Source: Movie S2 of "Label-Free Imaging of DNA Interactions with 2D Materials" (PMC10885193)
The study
The authors use interferometric scattering (iSCAT) microscopy, which needs no dye, to watch single long double-stranded DNA molecules in liquid at the surface of hexagonal boron nitride (hBN), either pristine or patterned by focused ion beam (FIB) milling and water etching.

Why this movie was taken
It is the example of 20 kbp dsDNA on FIB-milled hBN, here a flake with etched parallel lanes (described as 1 µm wide, 35 nm deep, 1 µm apart). No cells are present. Left panel, "Native": the iSCAT image, in which lane edges give scattering contrast. Right panel, "Median-filtered": the same view after removal of the static background by a temporal median. Grey level is scattering contrast; DNA can appear as blobs with both bright and dark regions, and their shape, size and contrast can change between frames. The printed clock runs from 0 to 550 ms over 51 frames, about 11 ms apart. Scale bars 2 µm. Which stripes are trenches is not labelled.

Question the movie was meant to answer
Where does DNA appear on the patterned surface, how long does it stay, and how does it move relative to the lanes?

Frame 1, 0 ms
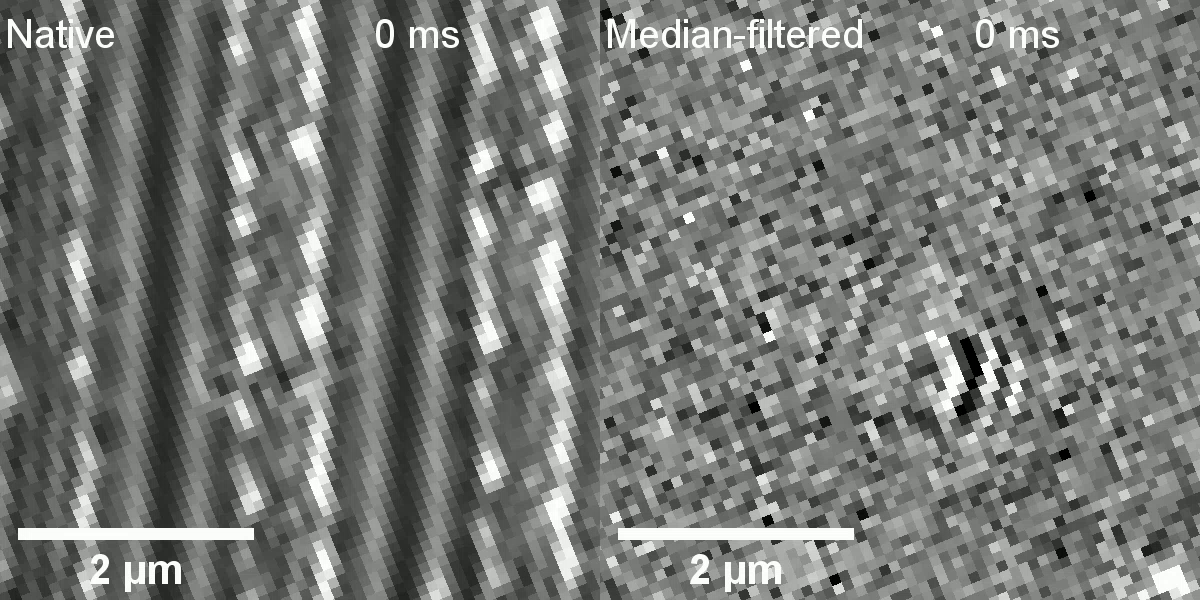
The system is a long, flexible polymer meeting a patterned crystal surface in liquid. Each 20 kbp double helix is about 6.8 µm long if stretched, but in free solution thermal motion folds it into a loose coil, typically somewhat under a micrometre across. Its phosphate backbone is negatively charged, so how long it stays near hBN depends on ions, surface chemistry and defects. Milling and etching add lane walls and probably reactive edge sites, which could hold or guide the molecule. Smooth and rough stripes, each about 1 µm wide, alternate here; which are trenches is not known.

At clock 0, two probable DNA molecules are already at or near the surface. The main one, near mid-field, is a compact signal about 0.7 µm across, with a dark core flanked by bright bands running parallel to the lanes. It lies on a smooth stripe, beside a bright, beaded lane edge. The banding may reflect interference with light from the nearby lane structure, so it does not prove that the DNA is stretched along the lane. The other, a bright patch about 0.5 µm across, sits about 2.4 µm away at the field margin, beside the next rough stripe. One frame cannot separate binding from passing diffusion. DNA that stayed fixed throughout would be removed with the background, so the apparently empty lanes may not be DNA-free.

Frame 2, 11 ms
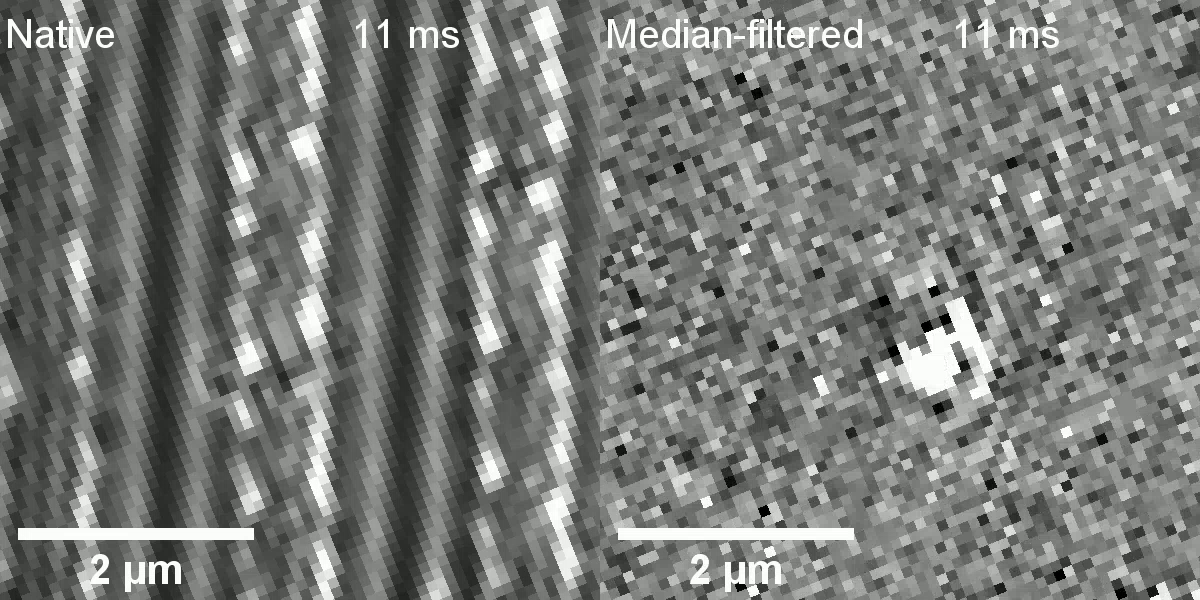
The DNA is still mobile at the surface, and within 11 ms its signal has shifted roughly 0.3 µm, about equally across and along the lanes, from the smooth stripe to its boundary with the neighbouring beaded edge. Scaled from published values, a free 20 kbp coil should diffuse at roughly 1–2 µm²/s [PMC4205855, PMC7377397]; drag near the wall favours the low end, so about 0.2 µm in-plane per frame is a fair guide. Ordinary thermal motion could therefore account for this step without flow or active guidance. The molecule is evidently not rigidly anchored, though a tethered coil could also rearrange this much. Mobility alone does not exclude adsorption: short single-stranded DNA slides while bound to hBN, but far more slowly, at about 0.04 µm²/s on a ribbon [PMC12177950].

The dark core has given way to a broad bright patch beside a bright band along the lane. Such a reversal probably means that the scattering phase changed: a height change of roughly 100 nm could do this, as could moving DNA segments over the etched step. The patch remains around 1 µm across or less, compatible with a coil, and its brightness does not mean more DNA arrived. Contact with the edge is not yet evidence of capture.

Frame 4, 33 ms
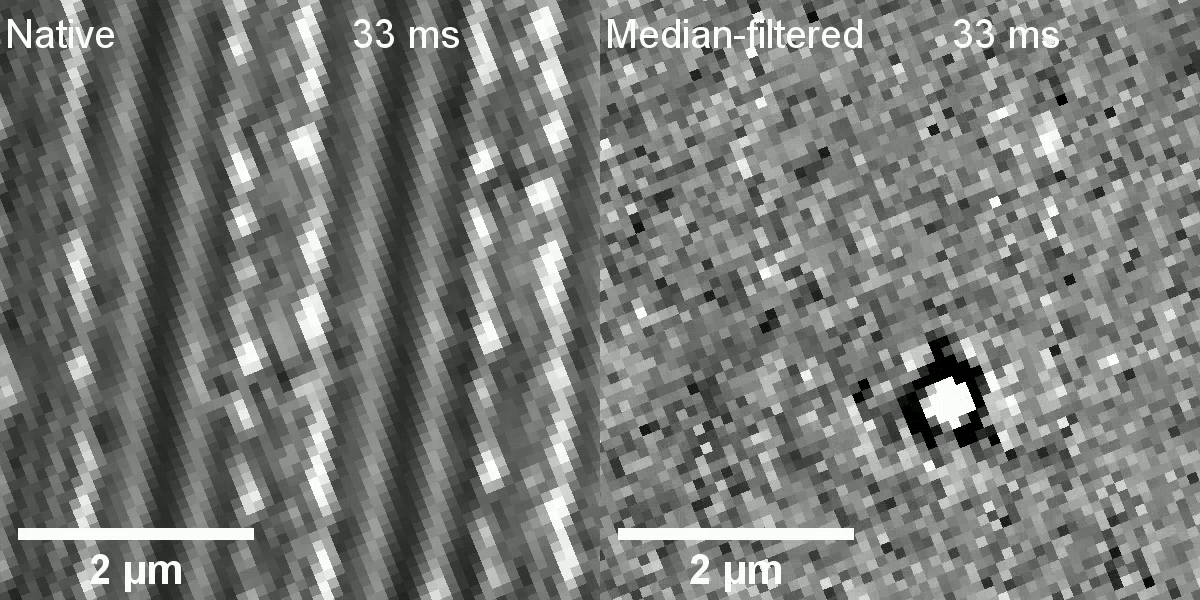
The DNA stays near the surface and keeps wandering, now mainly along the lane rather than across it. Its bright core barely shifts from 11 to 22 ms, then steps about 0.3 µm by 33 ms, ending beside the beaded edge, towards the smooth stripe. Free diffusion would typically carry it about 0.3 µm in-plane over 22 ms, so neither this pause and step nor its continued presence requires edge binding or guidance. One step along the lane is also too little to show a preferred direction.

The broad patch and side band have contracted to a bright core about 0.4 µm wide, first with dark flanks and then within a nearly complete dark ring. This more symmetric pattern is what a compact scatterer would give, so the coil is probably still folded rather than stretched along the wall. Because scattering phase also depends on height and the nearby step, a ring this strong could form without the coil tightening.

The separate DNA at the field margin turns from bright at clock 0 to a bright spot among dark patches at 22 ms, then fades by 33 ms. It probably rose or slid out of view, so that visit lasted at least about 20 ms.

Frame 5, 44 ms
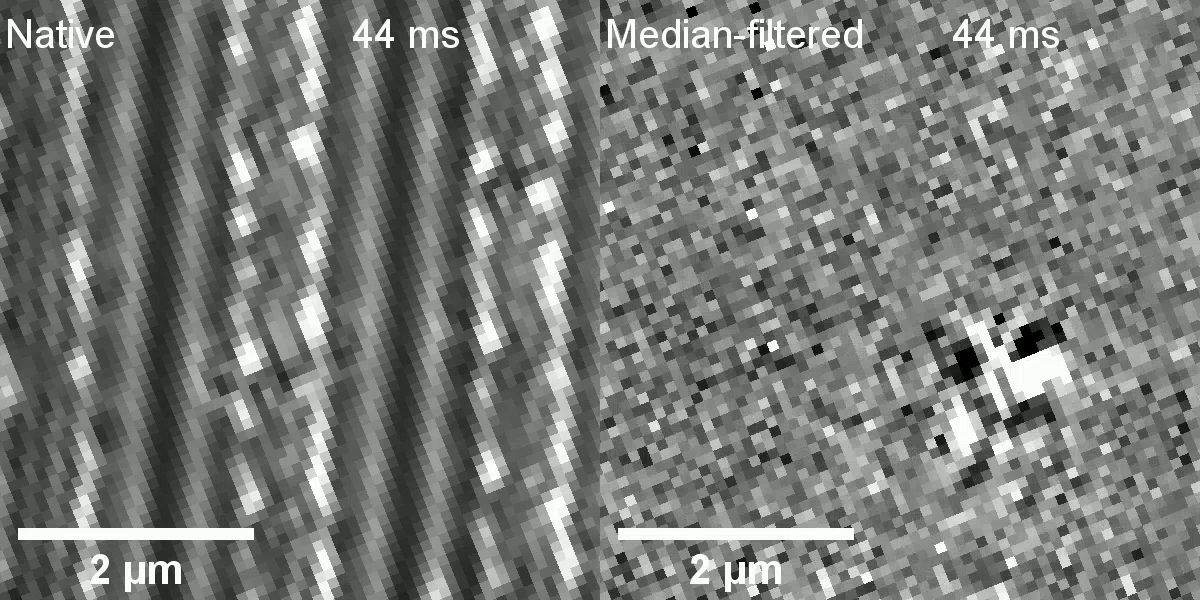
The DNA has left the beaded edge, or at least moved most of its scattering mass away from it: within 11 ms the strongest signal moves about 0.7 µm, mostly across the lane, into the neighbouring smooth stripe. This argues against firm capture at the edge and against confinement to motion along it.

The ring breaks into a broad bright patch, a narrow band parallel to the lane and a fainter streak nearer the old edge, together spanning just over 1 µm. The coil may have loosened or stretched across the stripe. Its slowest whole-chain reshaping probably takes about 40 ms, scaling from roughly 144 ms measured for 42 kbp DNA [PMC4205855], but parts of the chain rearrange faster. Interference with the stripe structure could also split one coil's signal, and a second molecule cannot be excluded.

Measured to the middle of the whole pattern, the step is nearer 0.5 µm, still large beside the roughly 0.2 µm expected from free diffusion. Reshaping could exaggerate it, and brief flow is possible; one step cannot tell.

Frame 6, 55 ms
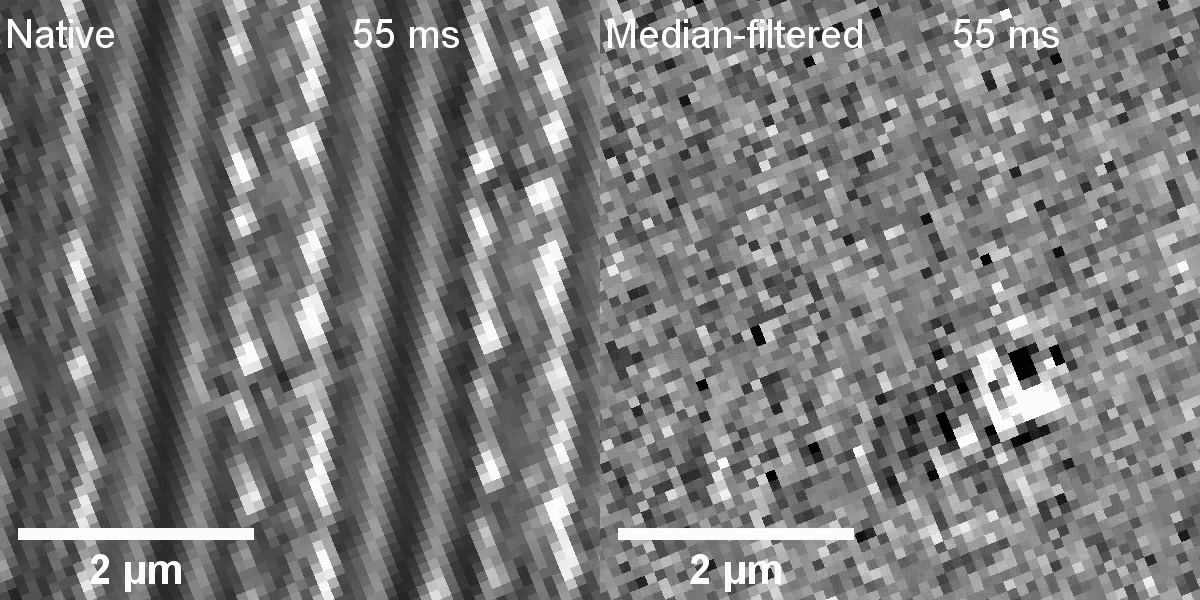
The DNA stays within the smooth stripe it entered at 44 ms and makes only a modest step, about 0.2 µm and mostly along the lane. That is about what free diffusion predicts over 11 ms. The large cross-lane jump therefore does not continue, which weakens the idea of sustained flow in that direction. It could still have been a brief push, or mostly reshaping of the coil.

The bright patch, the adjoining band and the dark spot beside them shift together while keeping much of their arrangement, so they probably come from one coil. The streak nearer the old edge fades and shortens, leaving the main signal about 0.7 µm across. A trailing part of the molecule may have been drawn back into the coil, though a height change or a second molecule drifting away could also dim it. Two frames in this stripe show that DNA can remain near its surface briefly, but not that it binds there.

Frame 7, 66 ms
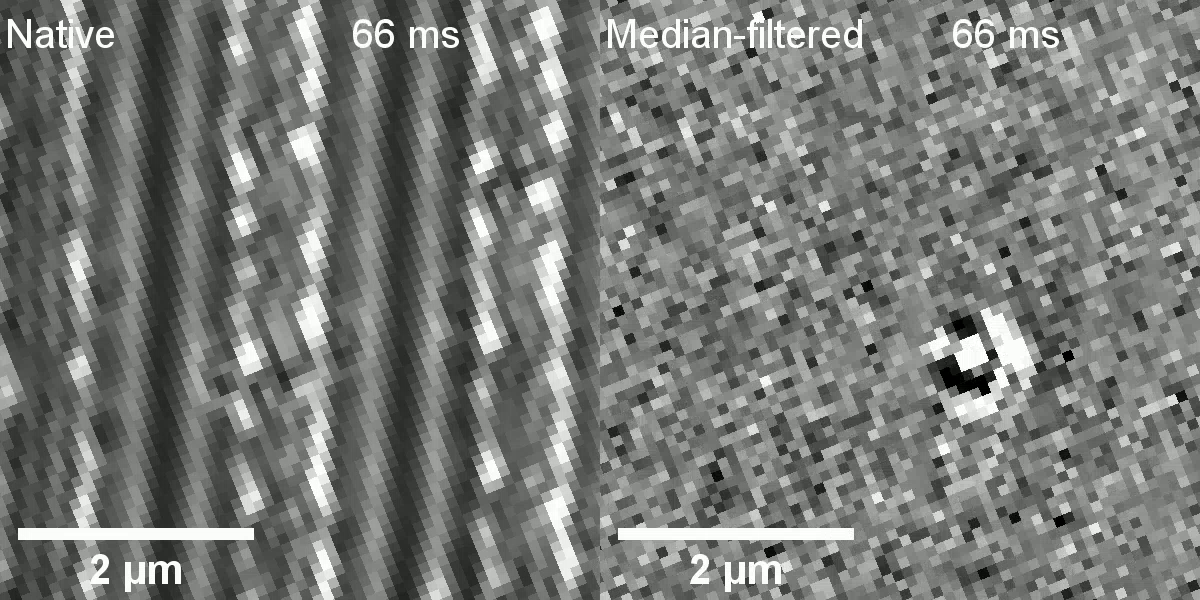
The DNA turns back toward the beaded edge it left at 44 ms, but remains near the middle of the smooth stripe. The centre of its signal moves roughly 0.4 µm in 11 ms, partly across and at least as much along the lane. Both components reverse the previous motion, which makes steady flow unlikely and fits a coil wandering near the surface. The step is about twice the typical free-diffusion step, so it would be uncommon for diffusion alone, but the changing pattern makes the centre uncertain by perhaps 0.1–0.2 µm.

The separate streak near the old edge is gone, and the signal is now one cluster about 0.9 µm across: a bright core, a broken dark ring, and a bright band on the side away from that edge. The molecule has probably gathered into a rounder coil, perhaps drawing in an outlying segment, though a second molecule leaving is still possible. The lane-parallel band may come from interference with the stripe, so it need not be a stretched strand.

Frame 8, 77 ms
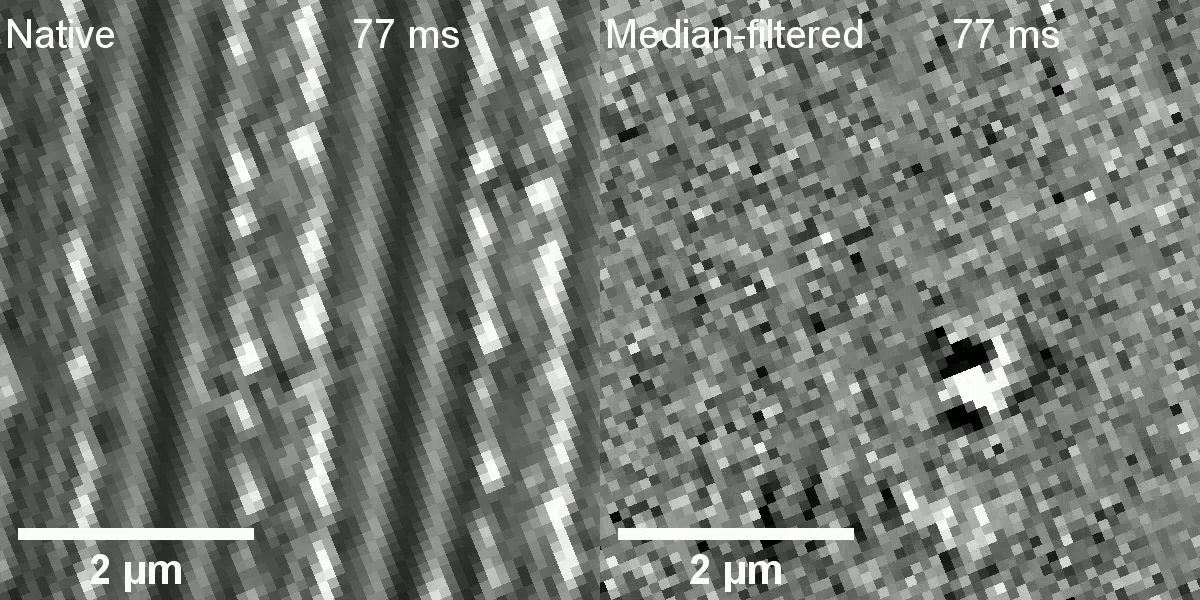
The DNA stays in the smooth stripe and now moves along the lane rather than continuing back to the beaded edge. Its bright core shifts about 0.3 µm, while the whole pattern shifts nearer 0.2 µm, an ordinary diffusive step. The turn toward the edge at 66 ms therefore looks like part of a random walk, not the start of capture.

The outer bright band has mostly faded, leaving a bright core between two dark patches along the lane. Because the molecule barely moved across the stripe, lateral position alone is a weak explanation; the coil probably changed height or drew in segments. At 77 ms, free diffusion would change its height by only about 0.4 µm, so its continued visibility does not require binding.

About 1 µm farther along the lane, faint bright and dark patches now rise above the noise. They could be a second DNA molecule approaching from solution, but one frame cannot exclude a background fluctuation.

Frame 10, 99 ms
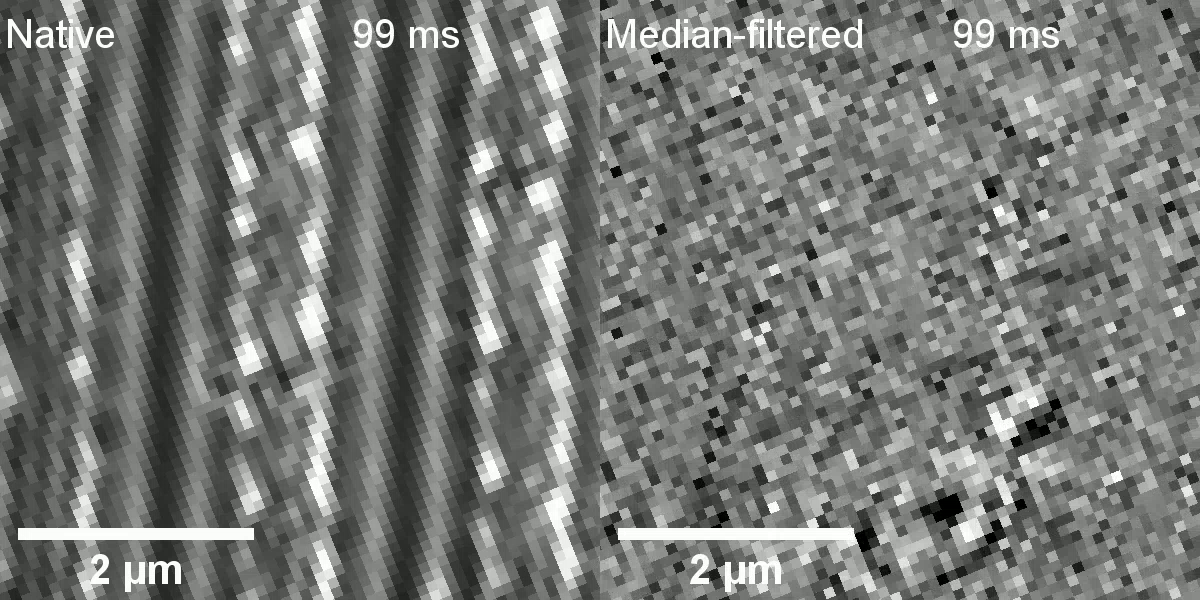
Two DNA molecules are now probably moving near the surface, the first in the smooth stripe and the second straddling the edge it shares with the rough stripe. The faint patches seen at 77 ms strengthen by 88 ms into a bright-and-dark cluster and are still distinct at 99 ms, so a background fluctuation is now unlikely. Their appearance fits a coil diffusing down from solution. The gap between the two signals goes from about 1.2 to 1.6 and then 1.0 µm, which suggests separate coils, although a thin, unseen strand joining parts of one molecule cannot be ruled out.

The first DNA moves about 0.4 µm across the stripe, then about 0.5 µm mainly along it. It is now past the stripe's middle, toward the beaded edge opposite the one it left. This weakens the idea of attraction to that first edge. Both steps are larger than the typical diffusive step, though the changing pattern makes its centre uncertain.

Its strong core has become a weaker bright–dark pair. It has probably risen or spread its segments, as a loosely held or unbound coil would, but scattering phase alone could also dim it, so this is not yet departure.

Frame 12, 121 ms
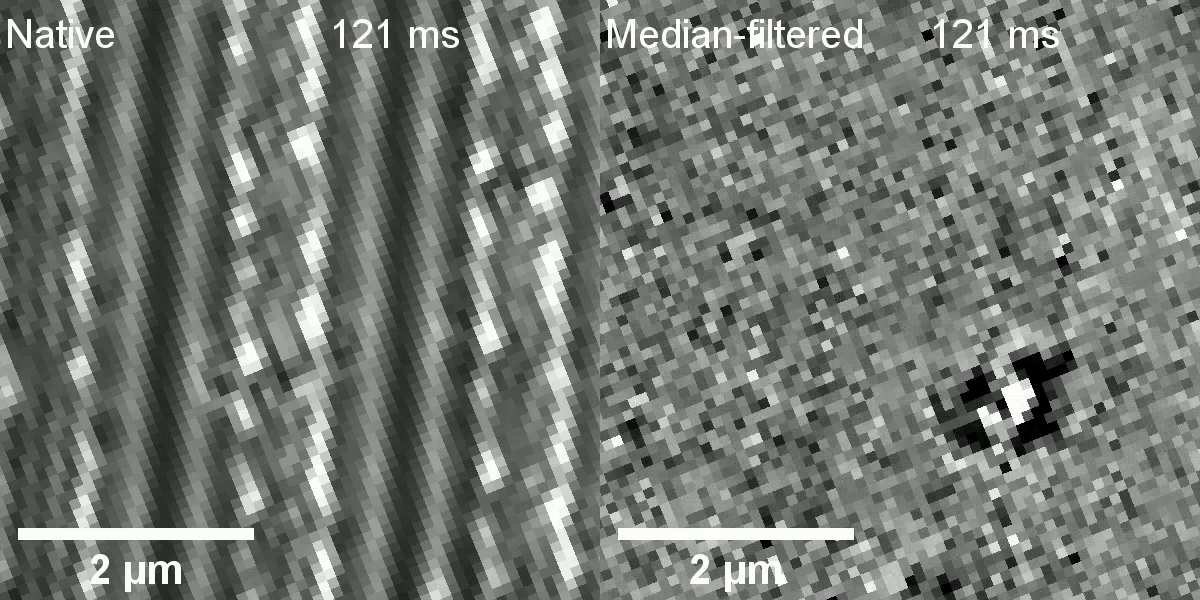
The first DNA stays near the surface in the smooth stripe and scatters strongly again, so its dimming at 99 ms was not the start of departure. By 110 ms it shows a broad bright core with dark flanks and an outer bright arc. By 121 ms the core has split in two inside a broken dark surround about 1 µm across. Its segments have probably regathered or moved to a height where they interfere more strongly. It moves about 0.2 and then 0.3 µm per frame, close to what diffusion predicts, and is back near the stripe's middle, so neither edge has captured it.

The second signal is no longer distinct inside the field. Only faint bright patches at 110 ms and a small dark patch at 121 ms lie near the field margin, a little beyond its last position and barely above the noise. A separate molecule has probably drifted toward the margin or risen out of detectable height; crossing 1 µm to merge in 11 ms would be unlikely. One extended molecule drawing in an outlying segment as the main signal strengthened remains possible.

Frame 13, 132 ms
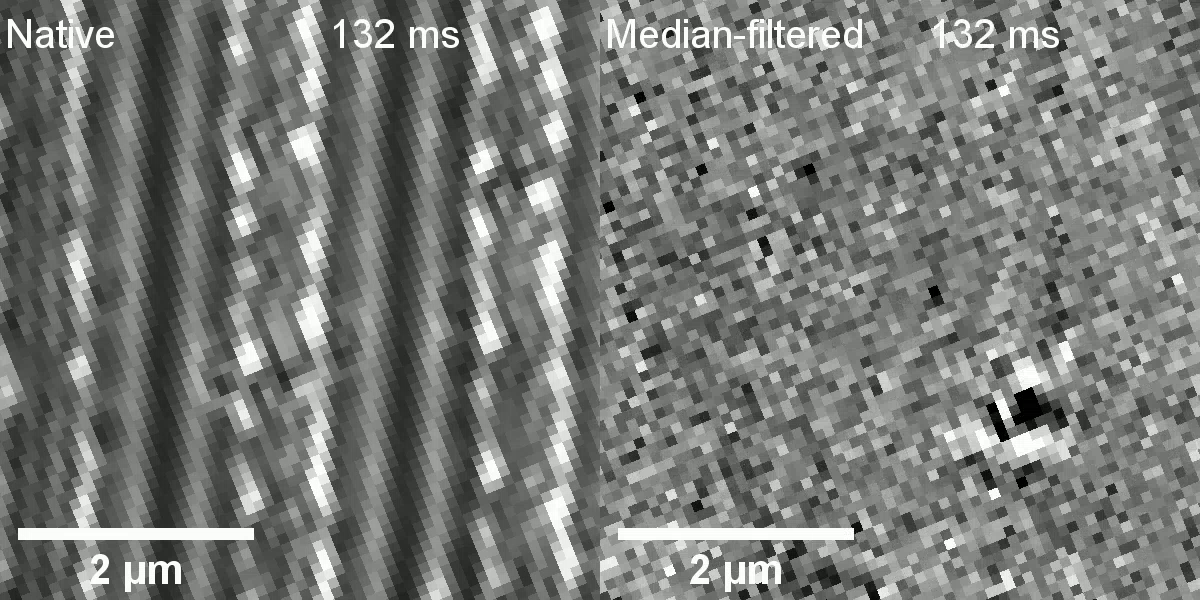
The DNA probably changed height or rearranged near the hBN over these 11 ms, without shifting across the lanes: its bright, split core in a dark surround becomes a dark core between bright arcs, while the centre of the pattern shifts only about 0.2 µm, nearly all along the lane. It stays near the middle of the smooth stripe, so crossing a lane edge cannot easily explain this reversal, as it could at 11 ms. A height change of roughly 100 nm would suffice, and free diffusion typically gives about 0.15 µm per frame. This makes it less likely that the whole molecule lies flat and fixed on the surface, although a coil tethered at one point could still bob this way, and rearranged segments could contribute.

The pattern remains about 1 µm across, with a short bright–dark streak beside the core, so segments may be unevenly spread. No second molecule is distinct inside the field, which fits either its departure past the margin or its incorporation into this coil.

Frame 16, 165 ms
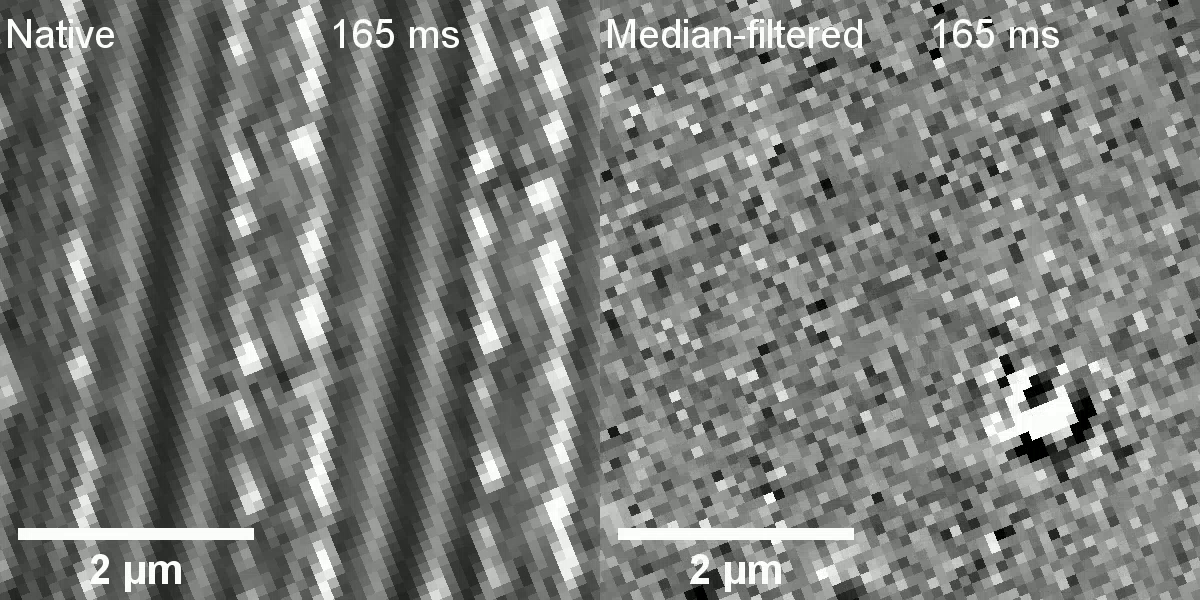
The DNA keeps fluctuating near the hBN without making net progress along the lane, while edging toward the far side of its smooth stripe. Its bright core moves about 0.3 µm along the stripe by 143 ms, about 0.2 µm mostly across it by 154 ms, then returns about 0.2–0.3 µm along it by 165 ms. It finishes roughly 0.2 µm from its 132 ms position, mostly across the stripe, and now lies just inside the boundary opposite the edge it touched at 11–33 ms. Free diffusion would typically give about 0.35 µm in 33 ms, so this restricted excursion fits either an ordinary random walk or a weak, flexible attachment. It gives no sign of steady sliding along the lane.

The dark core becomes a broad bright core at 143 ms, shrinks between dark patches at 154 ms, then broadens again. The coil is probably still changing height and redistributing its segments, so even if it is tethered, most of it remains mobile.

About 3 µm away, a strong bright patch appears at 143 ms, partly beneath the scale label. It is not distinct at 154 ms, and a small dark patch lies at nearly the same place, at the margin, by 165 ms. This is probably another DNA molecule lingering briefly while its contrast changes, though the label hides part of it.

